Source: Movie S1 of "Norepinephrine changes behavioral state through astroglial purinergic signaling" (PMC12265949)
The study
The authors hold larval zebrafish in agarose with the tail free, show them a visual scene that does or does not respond to their swimming, and study how neuromodulators, neurons and astroglia shape behavior.

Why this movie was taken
It shows one example trial of the basic behavioral assay and its tail tracking. One larva (5–8 days post-fertilization; genotype not stated for this movie) is filmed in grayscale. A forward-drifting grating is projected on the chamber floor to encourage swimming. In closed loop, swim attempts make the grating drift backward, signaling successful forward swimming; in open loop, swim attempts do not change the grating. White dots along the tail are the tracking overlay. The blue trace is tail angle; the red vertical line probably marks the current time (not stated). Text labels name the loop condition and periods defined by the authors. A clock is printed, but its units are not explained. No scale bar is visible in the frames seen.

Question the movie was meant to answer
How does the fish move its tail in closed loop and in open loop, and does this change within a period?

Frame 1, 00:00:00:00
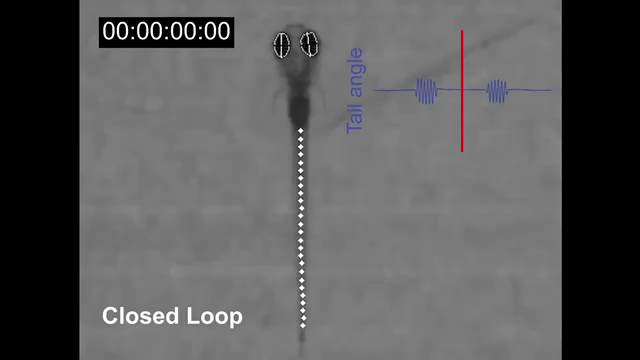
The larva is resting between swim bouts, its tail straight behind the agarose-held head. The tail-angle trace is flat at the line that probably marks the present, with one compact oscillating burst on either side of it.

Larval zebrafish swim in short bouts separated by pauses. A forward-drifting scene evokes the optomotor response, in which the fish swims along with the motion to hold its place. From other work, retinal motion signals reach the pretectum, then midbrain and hindbrain premotor neurons, which drive spinal circuits that contract left and right trunk muscle alternately. The two bursts fit that rhythm, swinging about equally to both sides as in forward swimming rather than turning.

In closed loop, each attempt makes the grating drift backward, so the brain receives the visual consequence it expects and the fish can probably keep its bouts modest. Open loop will remove that feedback and make swimming futile. The experiment asks whether the larva then swims harder, and whether it persists or gives up. Earlier zebrafish work linked futile swimming to noradrenergic neurons that activate radial astroglia, which in turn suppress swimming. None of those cells is visible here; this movie reports only their possible motor output.

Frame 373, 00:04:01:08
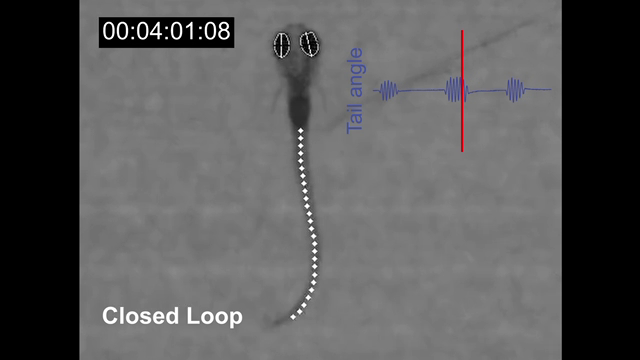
The larva keeps swimming in discrete bouts while its attempts still move the scene, and it is now near the end of one. The tail returns straight between bouts and is bent only when a burst crosses the vertical line, which supports reading that line as the present. Burst size and length vary, but neither shows a steady rise or fall, so this stretch gives no sign of escalating effort or giving up.

The trunk near the agarose stays almost straight while the far tail sweeps into a deep curve, and different bouts are caught with the tip swung to opposite sides. That shape fits a bending wave that grows toward the tail tip. From other work, excitatory spinal interneurons drive motor neurons with a head-to-tail delay, while inhibitory neurons crossing the midline silence the opposite side. The bout-to-bout variation probably reflects changing descending drive from the brain, perhaps adjusted by visual feedback.

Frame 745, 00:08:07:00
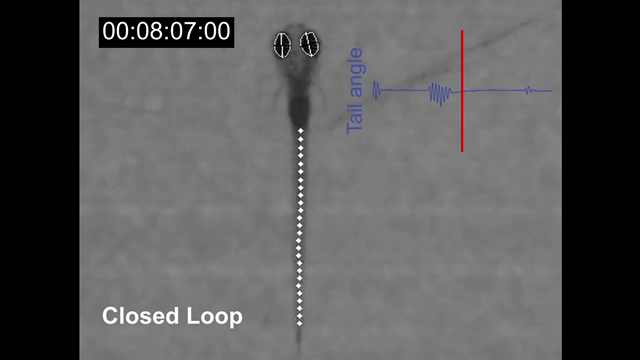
The larva still swims in separate bouts in closed loop, but its output has become more uneven. The bursts were strong early in this interval, then several were shorter and weaker, and a longer one has just ended. The tail is now straight, at the start of a longer pause than those around the previous bouts, and the trace ahead of the present line holds only a tiny burst. Because a larger burst interrupted the decline, and the drifting scene still answers each attempt, this looks more like ordinary variation in bout timing and vigor than giving up. Feedback that the fish is holding its place could also lower its drive to swim; these frames cannot separate the two.

The latest burst also swings further to one side than the other, unlike the balanced early bursts. Descending drive to left and right spinal circuits was probably slightly unequal, giving a forward bout with a small turning bias.

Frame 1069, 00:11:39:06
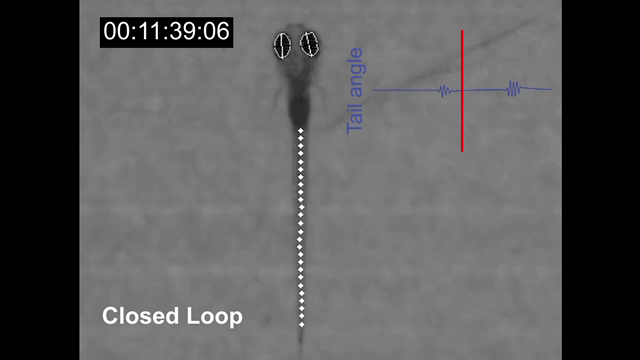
The larva resumes swimming after the long pause, so the earlier dip was not a lasting stop, but its output is now fading. The tiny burst is followed by two moderate bouts, then a smaller one, then after another long rest a weaker one still. Those two moderate bouts only match the weaker ones of the previous interval, and every rest between full bouts is now longer than any before this interval. The tail is straight again, with a slightly larger burst ahead on the trace.

The scene still answers each attempt, so this decline cannot reflect futility. The optomotor drive has probably weakened through habituation to steady motion, falling arousal, or feedback telling the fish it is holding its place; the trace cannot separate these. Bouts probably start when motion-driven excitation crosses a fluctuating threshold in brain premotor circuits, and that threshold is now reached less often.

Even in the tiny burst, the far tail curves while the trunk stays nearly straight, so weak drive still recruits a bending wave. The one-sided bias seen earlier is now slight, arguing against a sustained turning command.

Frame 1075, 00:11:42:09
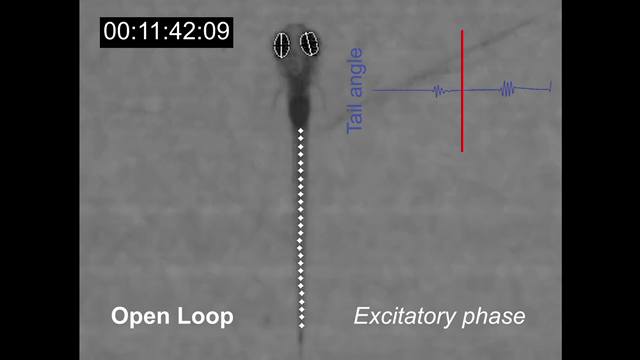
The larva has not yet changed its behavior: it is still resting with its tail straight as the assay switches to open loop. Swimming has now become futile, but the fish probably cannot know this, because the missing feedback shows up only when it swims. The "Excitatory phase" label is therefore the authors' name for the period, not a state this tail posture reveals.

The burst just ahead on the trace will be the first test. Its opening strokes should reflect drive set before any mismatch is detected. From other work, larvae adjust a bout to visual feedback only after about 220 milliseconds, and missing feedback lengthens bouts (PMC8602262), so a very short bout could end before the mismatch counts, leaving any change to later bouts. A steep deflection has just entered the far edge of the trace, about as tall as the swings of that burst. It shows that another movement will follow, but one incomplete swing cannot show escalating effort.

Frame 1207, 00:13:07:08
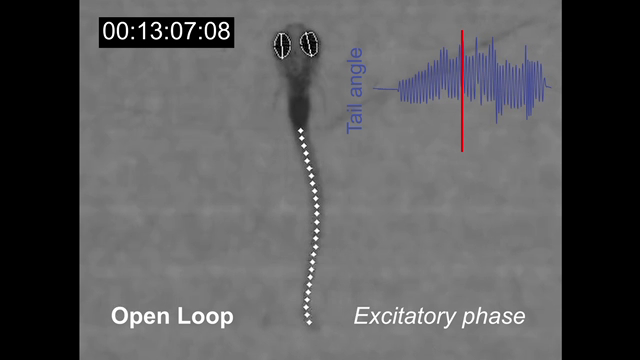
The larva has shifted from brief bouts to one sustained, escalating swim. Its first open-loop bout stayed short and modest, so missing feedback did not visibly prolong it. After a pause came the movement hinted at earlier: beats follow one another without rest and their swings grow over many cycles. The rise is mostly to one side, so drive to left and right spinal circuits is probably unequal as well as stronger. Bending now reaches the trunk near the agarose, which stayed almost straight in earlier bouts, suggesting that more of the body's muscle is recruited.

The delay and gradual growth fit a brain that registers failed swimming and raises motor drive. From other work, noradrenergic neurons respond to such failure, and norepinephrine can increase arousal and vigor; astroglia may be starting to integrate that signal. Loss of the feedback that normally helps end a bout, or a spontaneous struggle, could also contribute. The trace ahead shows vigorous beating continuing, then stopping, but the larva has not reached that stop yet.

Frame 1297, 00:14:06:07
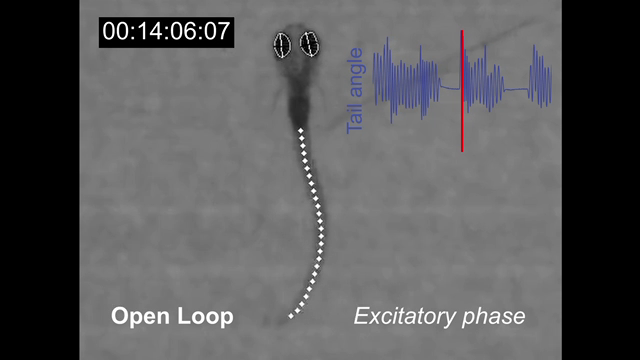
The larva keeps swimming hard, but its effort has stopped climbing and the long swim has broken into separate, still vigorous bouts. The swings level off, and their one-sided bias gives way to beating more nearly balanced about the midline, so left and right spinal circuits probably now receive more equal drive. The swim then ends within a few beats and the tail rests straight. This rest is brief, so it looks like a gap between bouts rather than giving up.

The larva has just started again with one of its largest swings, where the previous swim built up gradually from small ones. Motor drive therefore seems to have stayed high across the pause. That fits a lasting aroused state, probably noradrenergic, with astroglia perhaps still accumulating the failure signal; a strong turn or struggle-like opening stroke could look similar. On the trace ahead, this bout weakens and ends, yet another vigorous one follows, so suppression is not yet evident.

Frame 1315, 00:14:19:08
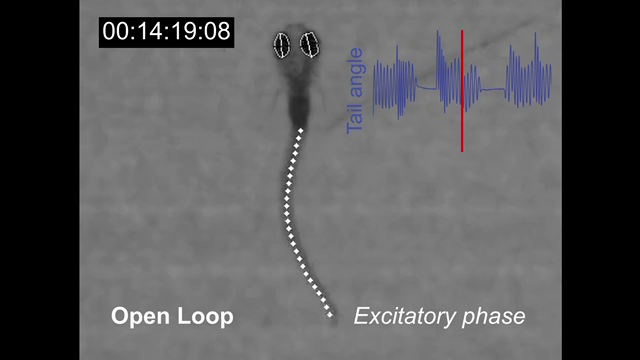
The larva is still in the same vigorous bout, and it is spending its effort unevenly: the largest swing came at the start, the next beats settle to smaller, roughly steady ones, and a single taller swing has just broken that run. The tail bends deeply to both sides, so the opening stroke led into sustained left-right swimming. This weakens the idea that it was an isolated turn, although a turning component at the start remains possible.

The trunk still leans to one side while the far tail sweeps to the other, so strong bending still involves more of the body than in closed loop. The early drop probably reflects a strong initial descending burst followed by weaker drive. Adaptation in spinal circuits may add to it, but the renewed tall swing suggests that descending drive fluctuates within the bout. Nor need the drop be astroglial suppression: on the trace ahead, after this bout fades and a short rest passes, the next one rises to comparably large swings. The excited state, probably noradrenergic, therefore seems to outlast each bout, so the larva has not given up.

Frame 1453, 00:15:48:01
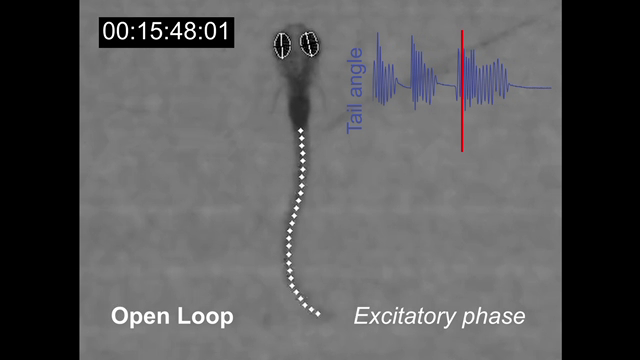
The larva keeps its vigorous swimming going through repeated bouts, with no sign yet of giving up. After its previous bout faded and it rested, it swam one long bout that peaked late, then a shorter one that opened with its largest swing and weakened. It is now early in a third strong bout. The pauses between them do not lengthen steadily, so high drive still restarts swimming, probably supported by noradrenergic arousal. The different bout shapes argue against a simple fatigue curve.

The largest swings again lean to one side, so the earlier balance was temporary. After the last two bouts the tail also stayed slightly bent and straightened slowly, perhaps from lingering one-sided motor tone or passive recoil.

On the trace ahead, this bout weakens, partly recovers and stops, followed by a quiet stretch already longer than the recent pauses. That could mark the start of suppression, possibly by astroglia that have accumulated the failure signal, or just another long rest; the larva has not reached it yet.

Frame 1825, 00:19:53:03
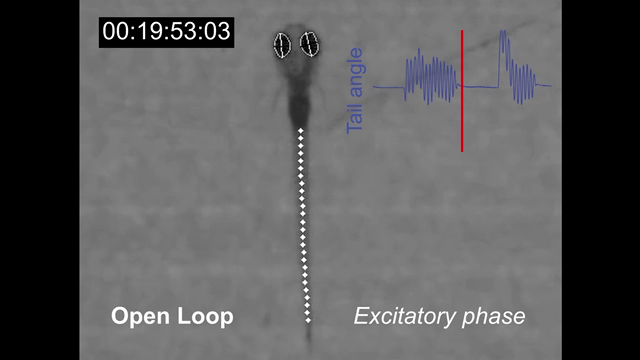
The larva is still not giving up. The long quiet stretch ended in another vigorous bout, so it was a rest and not the onset of suppression. Effort now comes in a more irregular form: one bout saved its biggest swings for the end, the next ended with swings beyond the plotted range, and another opened that way. A short, weaker bout and a long, moderate one followed. The tail is now straight again, with a further extreme opening swing ahead on the trace.

The extreme swings all go to the same side, with rhythmic beating before or after them. They probably reflect strong one-sided drive, as in turning or struggling, added to the swimming rhythm. Earlier zebrafish work associated such struggles with futility and noradrenergic activity.

Most pauses are now longer than the preceding few, although one was short. Bout initiation may be getting harder while vigor stays available, perhaps an early astroglial influence, but fatigue or ordinary variation would fit too.

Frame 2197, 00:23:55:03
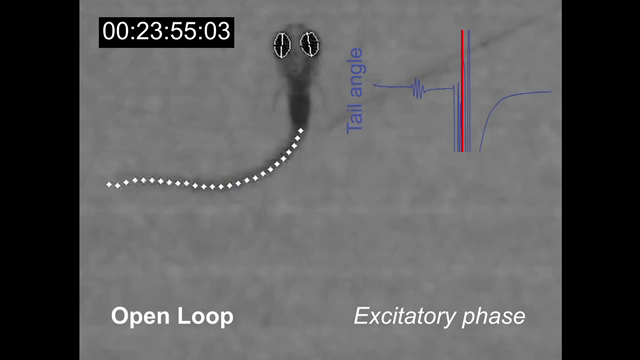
The larva has switched from rhythmic swimming to a struggle-like movement, the most forceful of the trial so far. Its body bends nearly at a right angle from just behind the agarose, where earlier bouts bent mostly farther back, so muscle along much of the trunk is probably contracting strongly. Swings leave the plotted range on both sides within only a few strokes, and they begin toward the side opposite the earlier extreme swings, which argues against a fixed turning bias.

Effort did not build smoothly to this. A swim with extreme opening swings gave way to three sustained ones, mostly with smaller peaks. After a rest the larva then made only one brief bout, no larger than those of closed loop, and struggled soon afterward. Swimming vigor was therefore already lower when the struggle began. The brain probably switched motor programs after repeated failure, perhaps with noradrenergic drive; in other work, struggling recruits partly different spinal interneurons. A spontaneous escape attempt remains possible.

On the trace ahead, the struggle stops and the tail straightens slowly without beating. That could be the first step toward giving up, but the larva has not reached it.

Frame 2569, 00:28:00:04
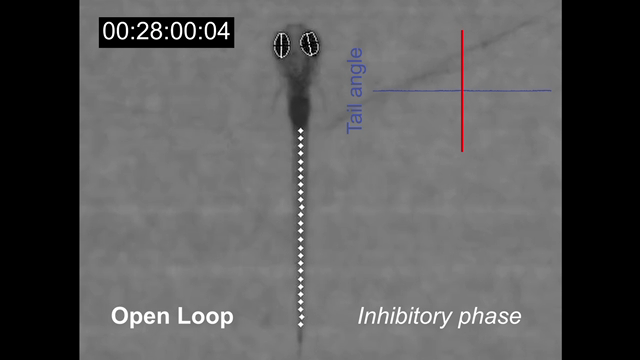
The larva has stopped swimming: the struggle ended within a few strokes and gave way to sustained motor silence. The tail straightened quickly at first, then ever more slowly without beating, as if lingering one-sided contraction relaxed or the body recoiled passively. The authors' label changes to "Inhibitory phase" during this straightening, so they date the change to the end of the struggle. Since then the trace has stayed flat, without even a tiny burst, for about four times the longest earlier rest. This makes it a change of state rather than another long rest.

The stop was abrupt and followed the most forceful movement. The weaker bout before the struggle could hint at waning drive, but a smooth decline alone does not explain the stop; exhaustion after the struggle remains possible. From other work, noradrenergic failure signals raise calcium in radial astroglia, which activate neurons in the lateral medulla that suppress swimming (PMC12889612). Accumulated astroglial activity probably crossed an effective level here, blocking bout initiation upstream of the spinal cord. The flat trace ahead shows the silence continuing; how long it lasts is still open.

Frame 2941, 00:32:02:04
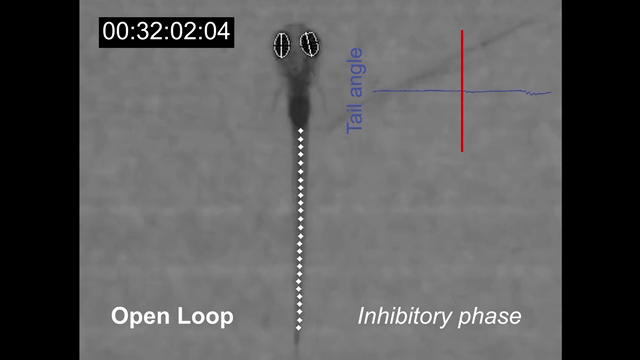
The larva stays passive: it makes no swim bout through this interval, even though the assay still gives it an unanswered scene. The silence is not quite absolute. After a long flat stretch, around 00:30:33, the tail makes one small ripple of a few beats, about half as tall as the tiniest burst of closed loop, and a barely visible one follows. No bout comes of either. The tail is straight again now, with another faint ripple and then a clearer one ahead on the trace.

The first ripple bends the tail itself, so it is a real movement rather than only tracking noise. It may be a weak motor command that reaches the muscle but fails to start a full rhythm, as expected if bout initiation is suppressed but not fully blocked. A small postural adjustment could look the same, and the fainter ripples are close to noise.

Suppression that far outlasts the struggle suggests a slow signal. From other work, astrocyte calcium stays raised during passivity (PMC12889612), and in mice norepinephrine acting through astrocytes weakens synapses by way of ATP-derived adenosine (PMC11142048). Such a signal would probably hold swimming down here, though fatigue is still possible. The ripples might be early signs of it waning.

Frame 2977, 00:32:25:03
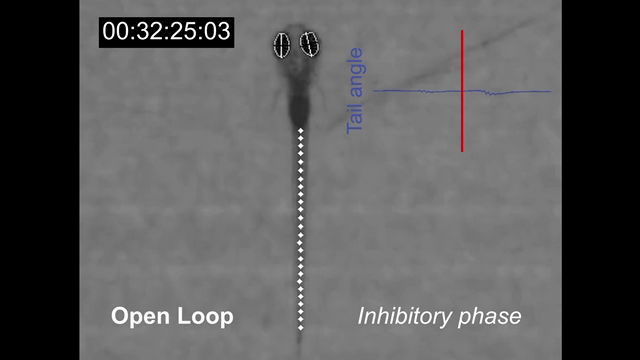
The larva remains passive: the faint ripple has passed without recruiting a bout, and the tail is straight and essentially still. That ripple was so small that it cannot be told from tracking noise.

The next ripple, still ahead, is clearer and about as tall as the first one in this passive period, with a shift of the tail to one side, but the trace beyond it drifts back to baseline and stays flat. The ripples therefore do not build steadily toward a bout, which weakens the idea that they signal waning suppression. If they are real motor commands, they probably show that some drive still reaches the spinal cord and muscle while the brain's bout-initiating circuits stay below threshold. Sustained inhibition downstream of astroglia could hold them there, but fatigue or low arousal after the struggle would look the same.

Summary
The larva probably swims to hold its place against a drifting scene: visual circuits drive hindbrain premotor neurons, which drive left-right spinal rhythms. In closed loop (clock 00:00:00:00 to about 00:11:39:06), it made short, modest bouts, bending mainly the far tail. Their size varied until about 00:08:07:00, then bouts weakened and rests lengthened. Open loop had begun by 00:11:42:09. The first bout stayed modest, then effort grew into a long swim (00:13:07:08) and repeated vigorous bouts (00:14:06:07 to 00:19:53:03), later with extreme one-sided swings. A brief weak bout and then a forceful struggle (00:23:55:03) followed. Beating stopped near 00:24:00, the tail straightened, and the authors' label changed from excitatory to inhibitory phase by 00:24:08. The larva stayed passive through 00:32:25:03, apart from small ripples.

The clock's units are not stated, but beats 2–3 clock steps apart fit larval tail beats only if the "minutes" field counts seconds. Closed loop and vigorous swimming would then each last about 12 seconds, and passivity more than 8.

From other work, noradrenergic neurons signal failed swimming and activate radial astroglia that later suppress swimming (PMC8215280, PMC12889612). The sequence fits this, but no such cell was imaged, and fatigue remains possible.

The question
The movie answers this clearly for this one trial. In closed loop the tail made brief, separate bouts that faded in the last third. In open loop, movement changed greatly within the same condition: vigorous swimming (00:13:07:08, 00:14:19:08), a struggle (00:23:55:03), then near-complete stillness (00:28:00:04 to 00:32:25:03). Because closed-loop swimming was fading, the open-loop rise reversed a decline. Effort did not rise smoothly; vigor and pauses fluctuated before an abrupt stop. One fish and one trial cannot show how typical this is, or prove that missing feedback caused each change. The movie includes no return to closed loop, and says nothing directly about norepinephrine or astroglia.

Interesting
1. The most forceful movement immediately preceded silence. The struggle might deliver the final noradrenergic push to astroglia, or simply exhaust the fish. The order is certain here; the cause is not. Testing: align many trials to struggles while imaging astroglial calcium, silence noradrenergic neurons, and offer a touch during passivity to test for fatigue.

2. Small ripples during passivity recruited no bout. They could be motor commands that escape while bout initiation is suppressed. The clearest one in the movie, near 00:30:33, visibly bent the tail, so it is probably a real movement; its meaning is uncertain, and the fainter ones approach noise. Testing: record motor nerves or hindbrain premotor neurons during passivity.

3. Extreme swings favored one side, while the struggle began toward the other. Futility might make the fish alternate turning directions or switch motor programs. The side change is clear but occurred once, so confidence in its meaning is low. Testing: compare swing direction across many fish and image left and right premotor and spinal neurons.

